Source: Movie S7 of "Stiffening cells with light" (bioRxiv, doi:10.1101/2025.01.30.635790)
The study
The authors hold single living cells with a glass micropipette, press them against a flexible glass indenter to measure their mechanics, and test whether exciting fluorescent probes inside the cells affects those mechanics.

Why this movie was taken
It is part of a comparison between large-bead indenters, which probe the cell as a whole, and sharp needle tips, which probe mainly its surface. A human CD4+ T cell loaded with the calcium probe Fluo-4 undergoes the "before-after" protocol: two indentations, 10 s of excitation light (blue for Fluo-4), two more indentations. Each indentation here is a compressive force held for 10 s with a small added modulation, too fast to see at this frame rate. Single panel, greyscale transmitted light: holding micropipette and cell at left, needle-tipped microindenter at right. No colour marker is shown; the caption does not say how the light exposure appears. 100x objective, 1 image per second, clock in min:s (00:00 to 01:48). Scale bar 10 µm. Room temperature.

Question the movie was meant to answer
How does the T cell respond to a needle pressed against its surface before and after light exposure, and does anything visible differ between the two?

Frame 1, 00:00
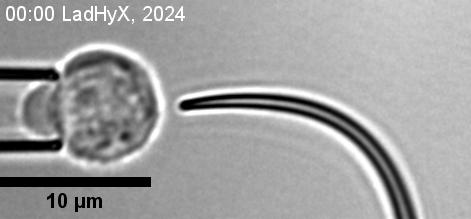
The system is a single human CD4+ T cell, a lymphocyte about 7 µm across, held by gentle suction so that its surface can be pushed. In T cells generally, a large nucleus fills most of the volume, leaving a thin shell of cytoplasm. Beneath a membrane folded into microvilli lies an actin cortex, which myosin II keeps under tension; in aspiration experiments such cells behave much like a very viscous drop held round by cortical tension (PMC10225623). That cortex and its membrane resist a local push and can remodel within seconds, while a large bead also loads the nucleus and the cell as a whole. The submicron needle tip used here should therefore report mainly on the surface. Fluo-4, loaded in the cell, binds calcium, but its excitation can also generate reactive oxygen species, which might damage membrane or cytoskeleton; whether that alters the mechanics is the question.

At this moment the cell is unloaded: the needle stands about 1.6 µm from its free side, and the facing surface is convex, without a dent. The body is nearly round, with granular contents and no blebs, protrusion or spread front, consistent with an intact, unpolarised cell. Suction already deforms it, drawing a smooth, rounded tongue about 2.5 µm into the pipette, so the cortex yields yet holds against a steady pull. Transmitted light cannot show calcium level or clearly delimit the nucleus.

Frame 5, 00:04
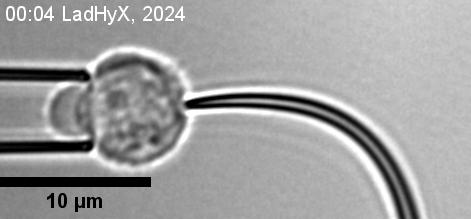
The T cell meets the needle and starts to push back. Pipette and cell advance about 2 µm together; the surface reaches the tip at about 00:03, and by 00:04 the tip has been carried back roughly 0.2 µm. The flexible needle bends only if the surface resists, so this displacement is the force readout.

At the tip the convex surface becomes a shallow dent, a few tenths of a micrometre deep. The rest of the body stays round and its granules shift only about 0.1–0.2 µm relative to the pipette, so most of the strain is local. The likely load-bearers are the tensed membrane and actin cortex, with compressed microvilli probably giving way first; neither is resolved here.

The tongue in the pipette also lengthens slightly, by about 0.3 µm. That began before contact, so slow creep under suction explains it better than the needle squeezing cytoplasm backward. No bleb or active protrusion answers the touch so far.

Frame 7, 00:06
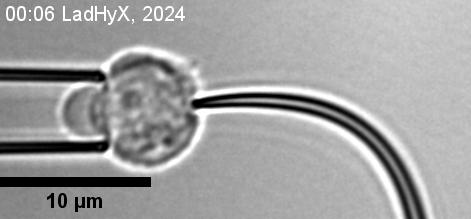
The T cell yields locally and pushes back harder as it is driven onto the needle. Over these 2 s pipette and cell advance about 1 µm at a steady pace, while the tip is carried back only about 0.5 µm. The tip has therefore sunk roughly another half micrometre relative to the held cell, and the larger needle deflection means a larger resisting force.

The shallow dent is now a notch with shoulders on both sides. Granules well behind it barely shift relative to the pipette, and the body does not measurably widen, which supports surface-dominated deformation. Probably the membrane and actin cortex bend and stretch around the tip, with membrane folds supplying slack. At this depth the nucleus might start to contribute, but its edge cannot be identified.

The surface looks bent rather than pierced: no leakage or bleb appears. The tongue lengthens little, if at all, so squeezed cytoplasm is not clearly escaping into the pipette.

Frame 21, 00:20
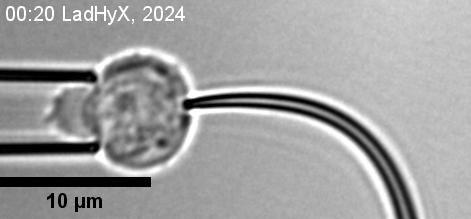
The T cell creeps under a nearly constant force, then recovers most of its shape as it is withdrawn. From about 00:07 to 00:16 the needle tip hardly moves, so the force is roughly held, yet the pipette advances another 1 µm and the notch reaches about 1.5–2 µm. Cortex and cytoplasm are therefore flowing, probably through actin turnover, crosslinker slip and drainage of fluid around the tip. A prominent granule keeps its distance from the pipette to within about 0.1 µm, so strain stays concentrated in front of it.

The upper surface becomes rough and crinkled while loaded and is only faintly so by 00:20, suggesting folding of slack membrane and cortex, although a slight tilt or focus change could contribute.

By 00:20 the notch is shallow, with no bleb or leak visible. The needle is now almost straight, bent by less than 0.1 µm against about 0.75 µm at 00:06 for a similar tip–pipette distance. The cell thus returns far less force on the way out, and energy has been dissipated. The tongue has lengthened about 0.2 µm, and its smooth end has turned ragged since about 00:15, possibly through local membrane–cortex remodelling. No effect of light can be inferred here.

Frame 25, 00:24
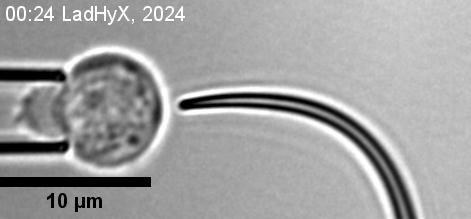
The T cell comes free of the needle and springs back almost to its original rounded shape, so most of the first indentation was recoverable. Contact is lost between 00:21 and 00:22 as the pipette retreats at about 0.5 µm/s. The needle had nearly finished straightening by 00:20: it relaxes by less than 0.1 µm more, reaches rest by 00:21 and does not rebound. The cell therefore releases the tip with almost no force left. No membrane tether appears, so adhesion was weak or too brief to catch at 1 image per second.

At 00:22 the indented face is slightly flattened; by 00:24 it is smoothly convex, and any remaining strain is below a few tenths of a micrometre. Membrane and cortical tension probably drive this recovery. The last faint crinkles along the upper margin smooth out on release, supporting load-induced wrinkling.

The granules keep their arrangement and no bleb or leakage appears, suggesting an intact surface. The tongue keeps its roughly 3.4 µm length and ragged end, so unloading has not reversed that change so far.

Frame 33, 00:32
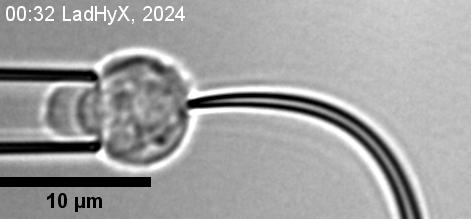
The T cell meets the needle a second time, still before the light exposure by the protocol, and resists much as it did at first contact. The pipette retreats until 00:26; by 00:27 it is back at its starting position, without a turn being shown, so a short pause was probably left out. It then advances at roughly 0.5 µm/s and contact comes between 00:30 and 00:31. By 00:32 the tip is carried back about 0.4 µm, with a dent of roughly 0.4 µm. The first indentation therefore left no obvious softening, though earlier loading could have changed it subtly.

Small crinkles reappear on the upper shoulder about when the needle arrives, strengthening the case for load-induced wrinkling of membrane and cortex.

Inside the pipette, the ragged tongue rounds into a smooth dome by 00:29, before contact. A curved inner boundary also moves about 0.5 µm deeper into the pipette, leaving a clearer cap ahead of it. It may be organelle-rich cytoplasm or the nuclear front. The granules move about 0.35 µm the same way and the tongue lengthens by about as much, so suction is probably drawing the whole cell inward while the cortex re-forms at the tip; a focus change could contribute.

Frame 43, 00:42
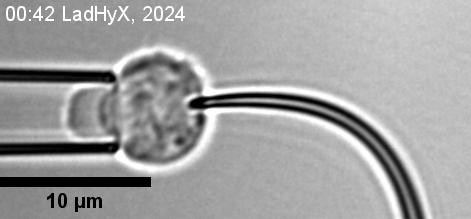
The T cell creeps again under a nearly steady force, so its surface still flows slowly once the elastic resistance is balanced. Needle bending peaks at 00:33, eases slightly by 00:34 and then holds steady, while the pipette advances another 0.7 µm or so. The notch deepens to roughly 1.4 µm, with shoulders closing around the tip. This hold bends the needle about 30% less than the first one, so its slightly smaller creep does not show a stiffer surface; nor is there obvious softening before light.

From 00:40 to 00:42 pipette advance and sinking speed up together, from about 0.1 to 0.2 µm/s, while the needle stays equally bent. Cortex might have yielded or membrane slipped around the tip. Without leakage or a bleb, piercing is not indicated.

The upper margin becomes angular under load, consistent with buckled cortex. The tongue shortens about 0.3 µm, mostly after 00:37, and its inner boundary and the granules shift by a similar amount out of the pipette. The cell as a whole therefore seems to slide outward, which fits a slight drop in suction better than contraction of the tongue alone; squeezing by the needle should push it the other way.

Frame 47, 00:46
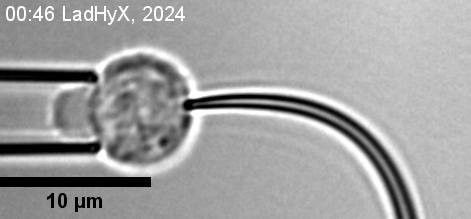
The T cell unloads from its second hold and its surface springs outward with the retreating needle. Pipette and cell creep slightly forward until 00:43, then retreat, reaching about 0.5 µm/s, while the tip follows by about 0.5 µm. The notch shrinks from about 1.4 µm to roughly 0.4–0.7 µm as the needle straightens. Membrane and cortical tension probably drive this recovery. At 00:46 the needle is bent by less than 0.1 µm, whereas a similar tip–pipette distance during loading at 00:33 bent it by about 0.7 µm. The cell thus returns little of the force, consistent with energy lost to viscous flow and cortical slip.

The angular upper margin softens as load falls, and neither bleb nor leakage appears. This recovery further weakens piercing as an explanation for the faster sinking at 00:40–00:42.

The tongue shortens another 0.3 µm, and its inner boundary and the granules move the same way, toward the needle. The cell is still sliding out of the pipette. Unloading may help by letting the body relax outward, but the slide began earlier, so reduced suction remains the simplest explanation and contraction is possible. The tip is still touching the cell; nothing here shows a light effect.

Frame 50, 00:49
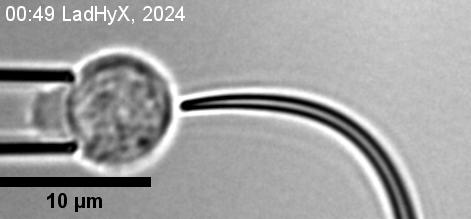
The T cell comes off the needle and rounds up again, completing the second recovery before light. Pipette and cell withdraw about 1.5 µm in 3 s. The remaining dent shrinks at 00:47 to a slight flattening with a small kink beside the tip at 00:48, where contact is marginal. By 00:49 there is a clear gap and the face is smoothly convex. The needle is already straight by 00:47, having less than 0.1 µm left to relax, so the last of the rounding takes place with almost no force on the tip.

This fast, nearly complete recovery again suggests that tension in the membrane and cortex restores the shape. Creep under load left no visible permanent dent. The absence of a bleb, leakage or visible tether argues further against piercing or strong adhesion.

The tongue shortens by only about 0.1 µm more, while the granules move about 0.2 µm farther from the pipette, so the cell's slide outward has slowed without clearly stopping. Granules keep their arrangement; slight blurring of the prominent one probably reflects focus. The cell thus appears intact going into the light exposure, which cannot be recognised here.

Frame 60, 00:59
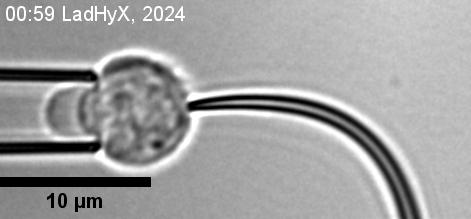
The T cell meets the needle for a third time and resists about as before, so no gross softening is visible early in loading. By protocol this indentation follows the light, yet the movie shows no 10 s pause. The exposure most plausibly falls in an unrecorded gap between 00:53 and 00:54, where the pipette jumps about 1 µm forward, twice its normal step, without being seen to turn, and the cell changes abruptly.

Across that gap the tongue lengthens by roughly 0.8 µm and rounds into a dome, its inner boundary moves about 0.7 µm deeper, and the granules shift about 0.6 µm the same way. The cell as a whole is thus drawn back into the pipette, undoing its earlier outward slide. Renewed suction, with the cortex re-forming at the tongue's end, explains this more simply than photodamage, though neither is recorded. A small rotation or focus change probably contributes.

The upper shoulder is uneven by 00:54, before contact, so load alone does not explain its crinkling. Contact comes near 00:57–00:58. By 00:59 the tip has moved back about 0.4 µm and the dent is a few tenths of a micrometre deep, close to the second contact. No bleb or leakage appears.

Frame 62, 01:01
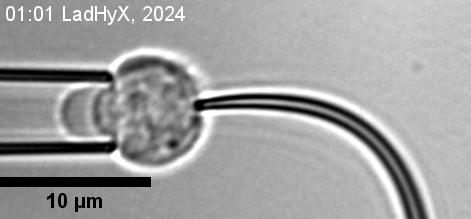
The T cell is pushed further onto the needle for the third time and resists much as it did before: pipette and cell advance about 1 µm in 2 s while the tip is carried back about 0.4–0.5 µm. The remainder is local sinking, and the dent becomes a notch roughly 0.7 µm deep. This split between needle bending and indentation is close to the one at 00:04–00:06, so if the light has already been given, it has not visibly softened or stiffened the surface. Stiffness changes too small for this eye comparison remain possible.

Strain is still concentrated at the front. The prominent granule keeps its distance from the pipette, and the shoulder on its side of the tip bulges more than the opposite one, probably because the tip presses slightly off-axis or the cortex is uneven.

The tongue and its inner boundary travel with the pipette unchanged, so the change at 00:52–00:54 has settled. Without a bleb or leak, membrane and cortex appear to remain attached and intact.

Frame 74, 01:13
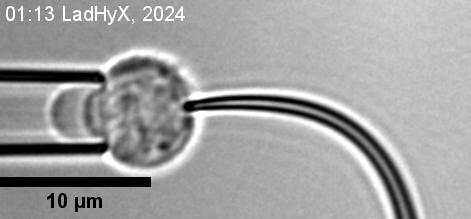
The T cell creeps under its third nearly steady force, then begins to recover, much as it did in the two earlier holds. From 01:01 to 01:09 the needle tip stays put while the pipette advances about 0.7 µm, so the notch deepens to roughly 1.3–1.4 µm. Over the same 8 s the first hold, at nearly equal needle bending, gave about 0.95 µm, and the second, at about a third less bending, about 0.75 µm. If the light has been given, it has therefore caused no gross softening or fluidising of the surface; smaller effects remain possible.

Unloading starts by 01:11. At 01:13 the tip–pipette distance slightly exceeds that at 01:01, yet the needle has relaxed by about 0.8 µm and is almost straight. The cell pushes back far less at the same indentation, so energy has been lost, probably to cortical slip and cytoplasmic flow.

The upper front shoulder stays slanted and angular, suggesting slack or buckled cortex. The prominent granule and the tongue barely move relative to the pipette, so strain remains local. Without a bleb or leak, the membrane looks intact; the tip still sits in a shallow dent.

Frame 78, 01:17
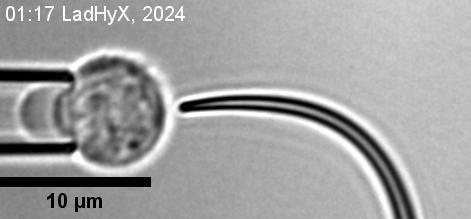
The T cell comes free of the needle for the third time and rounds up much as it did after the earlier holds. Pipette and cell retreat steadily by about 2 µm in 4 s. The needle, almost straight at 01:13, relaxes by only about 0.1 µm and is at rest by 01:14, while the tip still sits in a shallow dimple. The dented surface therefore carries almost no force before it lets go. At 01:15 contact is marginal and the face slightly flattened, and by 01:16 a gap is clear and the face is convex.

Tension in membrane and cortex probably drives this recovery. If the light has been given, it has not visibly slowed the rebound, although changes faster than 1 s would be missed. No dent remains, but the whole face sits about 0.3–0.4 µm closer to the pipette than just before this contact. A small shift of the body explains part of that; the rest may be slow viscous strain. The needle stays still as they separate, so nothing suggests a tether.

The upper front shoulder becomes rounder but stays slightly uneven, fitting partly persistent cortical folding. Granules and tongue keep their positions relative to the pipette, and no bleb or leakage suggests piercing or membrane–cortex detachment.

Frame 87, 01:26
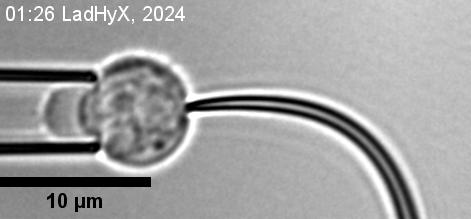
The T cell meets the needle for the fourth time, the second post-light indentation by protocol, and again resists at once. The pipette retreats until about 01:20, then advances at roughly 0.5 µm/s, and contact comes at about 01:25. The surface meets the tip about 0.5 µm farther along the pipette's advance than in the third cycle, because the cell's face still rests 0.2–0.3 µm closer to the pipette than before that load, with timing uncertainty making up the rest. By 01:26 the tip is carried back about 0.2 µm with a dent of a few tenths of a micrometre, much like the earlier first moments of contact. Membrane and cortex thus show no obvious delayed softening after light and another load, though small differences would be missed.

While free, the face stays round and convex and creeps outward by about 0.1 µm, but a small kink persists on the upper front shoulder. It is probably a fold of membrane and cortex that outlasts unloading.

The tongue and its inner boundary keep their positions relative to the pipette, unlike before the second and third contacts, so tongue remodelling is not required for each approach. Near the pipette mouth a curved internal contour sharpens around 01:22–01:23, perhaps from organelle movement or focus. No bleb or leakage appears.

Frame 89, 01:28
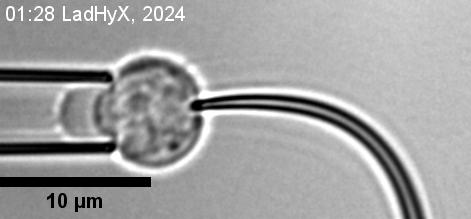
The T cell yields locally and pushes back harder as the fourth loading continues. Over 2 s pipette and cell advance about 1 µm at a steady pace, while the tip is carried back about 0.45–0.5 µm. The tip therefore sinks another 0.55–0.6 µm, turning the shallow dent into a notch about 0.7 µm deep with a shoulder on each side.

The earlier loadings carried the tip back about 0.5–0.6 µm for a similar advance. After light and repeated loading, the surface is thus at most slightly more compliant; this gap is close to measurement error, and contact timing is uncertain to a fraction of a second. No gross softening or stiffening is evident.

The prominent granule, tongue and inner boundary move almost exactly with the pipette, so strain stays at the front, probably as bending of membrane and actin cortex. The folded upper front shoulder becomes slightly more uneven as load rises, suggesting that existing slack buckles further. No bleb or leakage appears.

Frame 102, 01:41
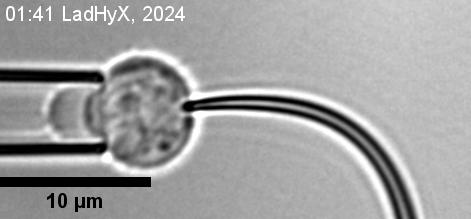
The T cell creeps under its fourth nearly steady force, but much less than before, then starts to recover. Loading ends at about 01:29; the needle tip then stays put until 01:38 while the pipette advances only about 0.3 µm, taking the notch to roughly 1.3 µm. That is less than half the creep of any earlier hold, although the needle is bent slightly more than in the first and third. The surface has therefore become more resistant to slow flow. Repeated loading may have used up surface slack, or the cortex may have stiffened after light; a single cell without a dark control cannot separate these.

Unloading is under way by 01:39. At 01:41 the tip–pipette distance matches 01:28, yet the needle has relaxed by about 0.6 µm and is straight, so the cell pushes back almost not at all on the way out. Cortical slip and viscous flow probably dissipate that energy.

The granules hold their positions relative to the pipette, and the upper shoulder stays faintly uneven. The tongue rounds slightly and lengthens by only about 0.1–0.2 µm. No bleb or leak shows delayed photodamage, and the tip still rests in a shallow dent.

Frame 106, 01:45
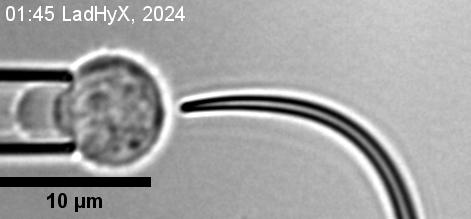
The T cell comes free of the needle for the fourth time and rounds up again, completing its second recovery after the light by protocol. Pipette and cell retreat about 2 µm in 4 s, while the needle does not measurably relax further. Almost no force therefore remained at 01:41 even though the surface was still dented, consistent with cortex and cytoplasm lagging behind the falling load.

The dent is a shallow dimple at 01:42; at 01:43 contact is marginal and the face slightly flattened, and by 01:44 there is a clear gap and a convex face. Tension in membrane and cortex probably still drives this rebound, with a time course close to the earlier releases. A faint corner beside the indented spot softens by 01:45 but is still detectable, perhaps a small fold relaxing.

Tongue and granules keep their positions, with no visible tether, bleb or leakage. Across the four cycles, resistance and rebound show no clear before–after difference; the one distinct change is the small creep in the fourth hold, which repeated loading could equally explain. Small mechanical changes or changes in calcium would not show here.

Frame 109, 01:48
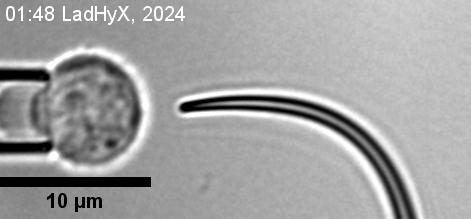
The T cell is now unloaded and stays close to its rounded resting shape, so the movie ends without any visible delayed reaction to light or to four indentations. Pipette and cell retreat another 1.5 µm or so, leaving the needle tip stationary. The needle had therefore already relaxed, and no tether is pulling on it.

A slight point near the indented spot remains through 01:48. It is probably a small fold of membrane and cortex that relaxes more slowly than the main dent, although focus could exaggerate it. The upper front shoulder also keeps a subtle unevenness.

Granules hold their arrangement, and the tongue keeps its length until its end leaves view. No bleb, leak or swelling suggests membrane–cortex detachment. The surface resists and rebounds similarly before and after the protocol's light step, although it crept least in the last hold; modest mechanical changes, calcium signals and later damage remain untested here.

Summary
A human CD4+ T cell resists a needle at its surface, probably mainly through its tensed membrane and actin cortex. These can flow slowly and store enough tension to restore the cell's shape. Contacts begin near 00:03, 00:30–00:31, 00:57–00:58 and 01:25. Each time the cell bends the needle while a local dent deepens to about 1.2–2 µm, as the deeper granules largely keep their positions. Under nearly steady force the surface creeps by about 1.0, 0.8, 0.7 and 0.3 µm, although the second hold bends the needle about 30% less than the first. After every hold the cell pushes back far less at similar indentation, so it dissipates energy; the needle is almost straight while the surface is still dented. The cell is round and free again by 00:22–00:24, 00:49, 01:16 and 01:44, apart from small surface folds and a face resting a few tenths of a micrometre nearer the pipette after the third load. No bleb, leak or visible tether appears. The whole cell also slides about 0.6 µm out of the pipette between about 00:34 and 00:53 and is back inside at 00:54; its tongue ends about 1.3 µm longer than at the start.

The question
The movie answers this partly. The needle produces a local, viscoelastic and largely reversible response, shown by contact at 00:59 and 01:26 and recovery at 00:24 and 01:48. Resistance during loading is similar in the first and second pairs: the needle bends about 0.5–0.6 µm per micrometre of pipette advance before and 0.4–0.5 µm after, a difference too small to interpret in one cell. There is no gross softening, stiffening or visible injury. Creep is distinctly smaller in the fourth hold, but it also declines across cycles, so conditioning by repeated loading is as plausible as light. The exposure itself is not shown; it most plausibly falls in an unrecorded gap between 00:53 and 00:54, where pipette, tongue and granules all jump. Renewed suction could explain that jump. One cell, without force traces, the fast modulation or a no-light control, cannot exclude modest mechanical effects.

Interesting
1. Creep falls to about 0.3 µm at 01:29–01:38, under slightly more needle bending than the first and third holds. Slack may have been used up, or the cortex may have stiffened after light; the drop is clear, its cause is not. Repeat four holds at one fixed force in cells kept dark and cells exposed to light.

2. Tongue, inner boundary and granules move together out of the pipette from about 00:34 and back in by 00:54, while the tongue's end turns ragged at 00:15–00:26 and domes by 00:29. The shared motion favours changing suction over contraction; the raggedness may be local cortex detaching and re-forming. The clear cap ahead of the boundary, conspicuous at 00:59 and 01:26, may be fluid cytoplasm excluded from the nucleus or organelles. Record pressure with membrane, F-actin and nuclear dyes, with and without myosin II inhibition.

3. The upper surface is roughest in the first hold, becomes angular in the second, and from 00:54 keeps a few uneven spots even between contacts; a small corner near the needle site persists at 01:48. Membrane–cortex folds may relax more slowly than the main dent; confidence is low to moderate, since focus or rotation could contribute. Test with membrane and actin imaging through longer recoveries, including cells left in the dark.

